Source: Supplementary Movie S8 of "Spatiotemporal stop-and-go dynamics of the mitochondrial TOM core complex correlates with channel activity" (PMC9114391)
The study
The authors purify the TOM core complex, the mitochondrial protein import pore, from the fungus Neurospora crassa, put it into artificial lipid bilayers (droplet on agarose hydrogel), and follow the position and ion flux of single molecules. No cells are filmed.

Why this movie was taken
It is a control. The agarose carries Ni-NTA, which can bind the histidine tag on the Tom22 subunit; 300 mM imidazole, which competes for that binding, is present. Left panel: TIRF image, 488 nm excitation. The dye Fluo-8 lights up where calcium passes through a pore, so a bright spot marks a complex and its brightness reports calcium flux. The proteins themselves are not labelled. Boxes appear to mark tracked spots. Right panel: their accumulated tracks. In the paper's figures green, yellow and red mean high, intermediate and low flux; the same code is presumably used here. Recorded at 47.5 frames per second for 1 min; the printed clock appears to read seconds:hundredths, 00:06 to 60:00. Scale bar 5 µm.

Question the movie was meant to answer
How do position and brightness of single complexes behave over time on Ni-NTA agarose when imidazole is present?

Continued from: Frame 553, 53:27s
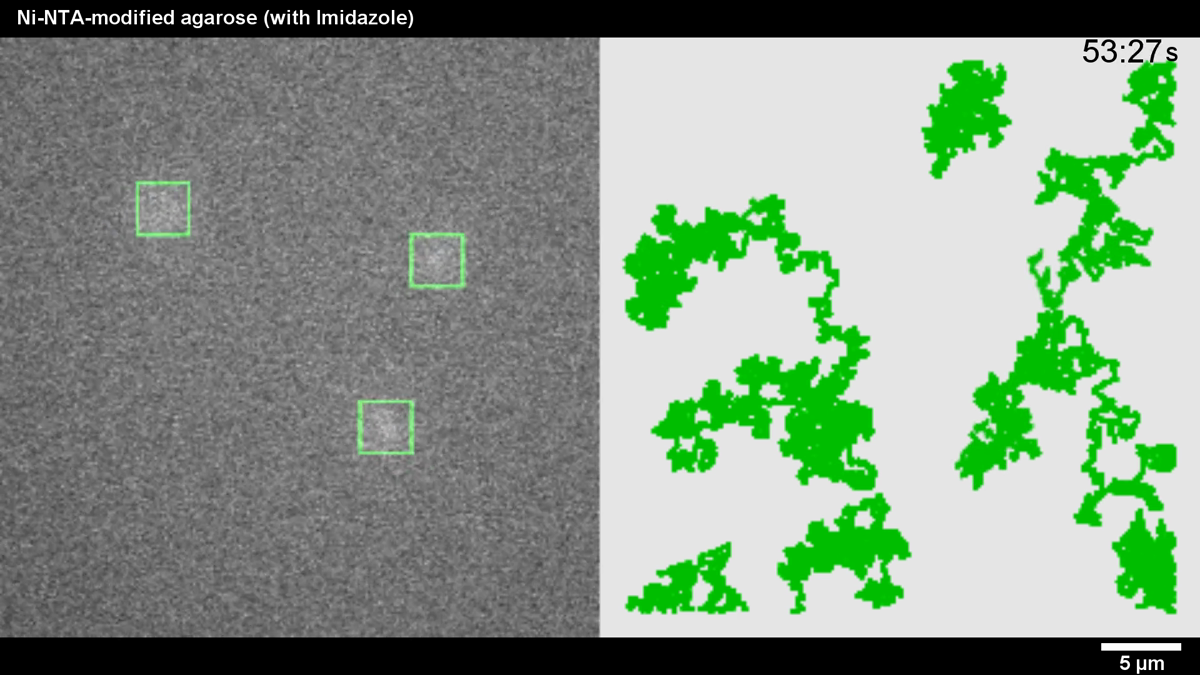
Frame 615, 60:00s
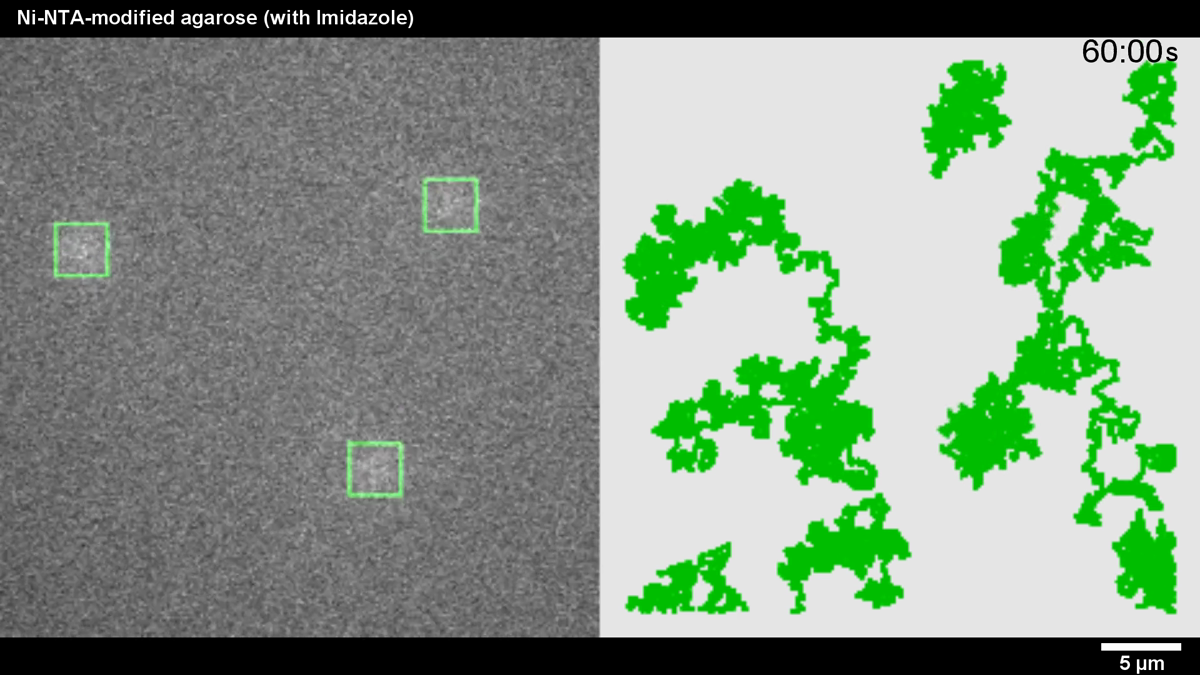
The three TOM core complexes diffuse and conduct to the end of the minute. From 53.5 to 60 s their displacements imply roughly 1.9 µm²/s for the longest-tracked complex and 0.8 to 0.9 for the other two. The first runs about 6 µm between 57.7 and 58.9 s, then ends within 0.5 µm of that position a second later. The upper complex loops back onto its earlier path, while the lower one thickens its existing patch, still moving. Over the whole minute no complex lingers in one place longer than ordinary Brownian motion would allow, so the slow spells look like chance revisiting rather than Tom22 tethering.

Every plotted track stayed in the high-flux class all minute, so presumably both Tom40 pores usually remained open in these complexes. The longest-tracked complex was equally bright in its slowest and fastest stretches, so slowing alone does not lower flux. With imidazole present, Ni-NTA agarose alone does not visibly halt or lastingly close them. Non-conducting or very dim complexes could go undetected, and whether tethering lowers flux needs comparison without imidazole.

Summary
The TOM core complex holds two Tom40 β-barrel pores, joined by Tom22 helices and surrounded by small Tom subunits. In this bilayer, calcium passing through open pores makes Fluo-8 glow, so each spot probably reports one conducting complex. One complex was tracked at 0.1 s, and by 12 s four were moving and conducting. Two dimmed to about half for an instant, at 8.5 and 10.7 s. From about 27 to 32 s, the longest-tracked complex travelled roughly 13 µm into fresh membrane. Others were lost or first tracked at the field's edges, mostly with a glow still visible there, so they probably diffused out or in. By 39 s another complex showed a fast burst that later subsided, and from 46 to 60 s three complexes wandered, mostly independently. Slow spells, such as the upper complex at 51–52 s, ended in renewed movement. Every plotted track stayed in the high-flux class, presumably with both pores open. Imidazole presumably kept Tom22's histidine tag off the nickel, leaving the complexes free to move.

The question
With imidazole present, tracked complexes keep diffusing at about 1.4 µm²/s on average and keep high flux, with no lasting stop. No complex lingers longer than Brownian motion would allow. The movie answers this clearly for position and fairly well for brightness. The growing tracks at 17, 32, 50 and 60 s show the movement, and their flux code never switches. The longest-tracked complex is equally bright in slow and fast stretches. However, the spots are faint, very short dips fall within the high class, and closed or dim complexes could be missed. The movie alone cannot show that imidazole causes the free movement, or that tethering lowers flux. The paper's companion movie on Ni-NTA agarose without imidazole fits both ideas. There, most tracked complexes sit still at intermediate flux for 30 s, while two that move show high flux but also lower states. In this assay, stalling through Tom22 is linked to reduced flux (PMC12648644).

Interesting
First, apparent mobility ranged from about 0.6 to 3.3 µm²/s over stretches of a few seconds, between complexes and within one over time. This could be chance or brief, weak contact with the gel. I favour chance, with moderate confidence, because short stretches of one common diffusion rate scatter over most of this range. Displacement analysis at full frame rate, compared with unmodified agarose, would test it.

Second, one complex probably conducted for the whole minute without precursor, and its only clear dimming lasted less than half a second. Open may therefore be the pore's default state while it moves. I am fairly confident, since it kept its box almost throughout and still glowed at the edge when the box was lost. The short dips could be one pore closing or noise. Frame-by-frame brightness traces, with and without presequence peptide, would test it.

Third, three complexes stepped the same way by 1–3 µm near 49 s. Brief membrane flow or a small gel shift could couple them, but independent molecules would often line up once by chance, so my confidence is low. Correlating steps among many complexes, alongside a labelled lipid and beads fixed in the agarose, would separate these causes.

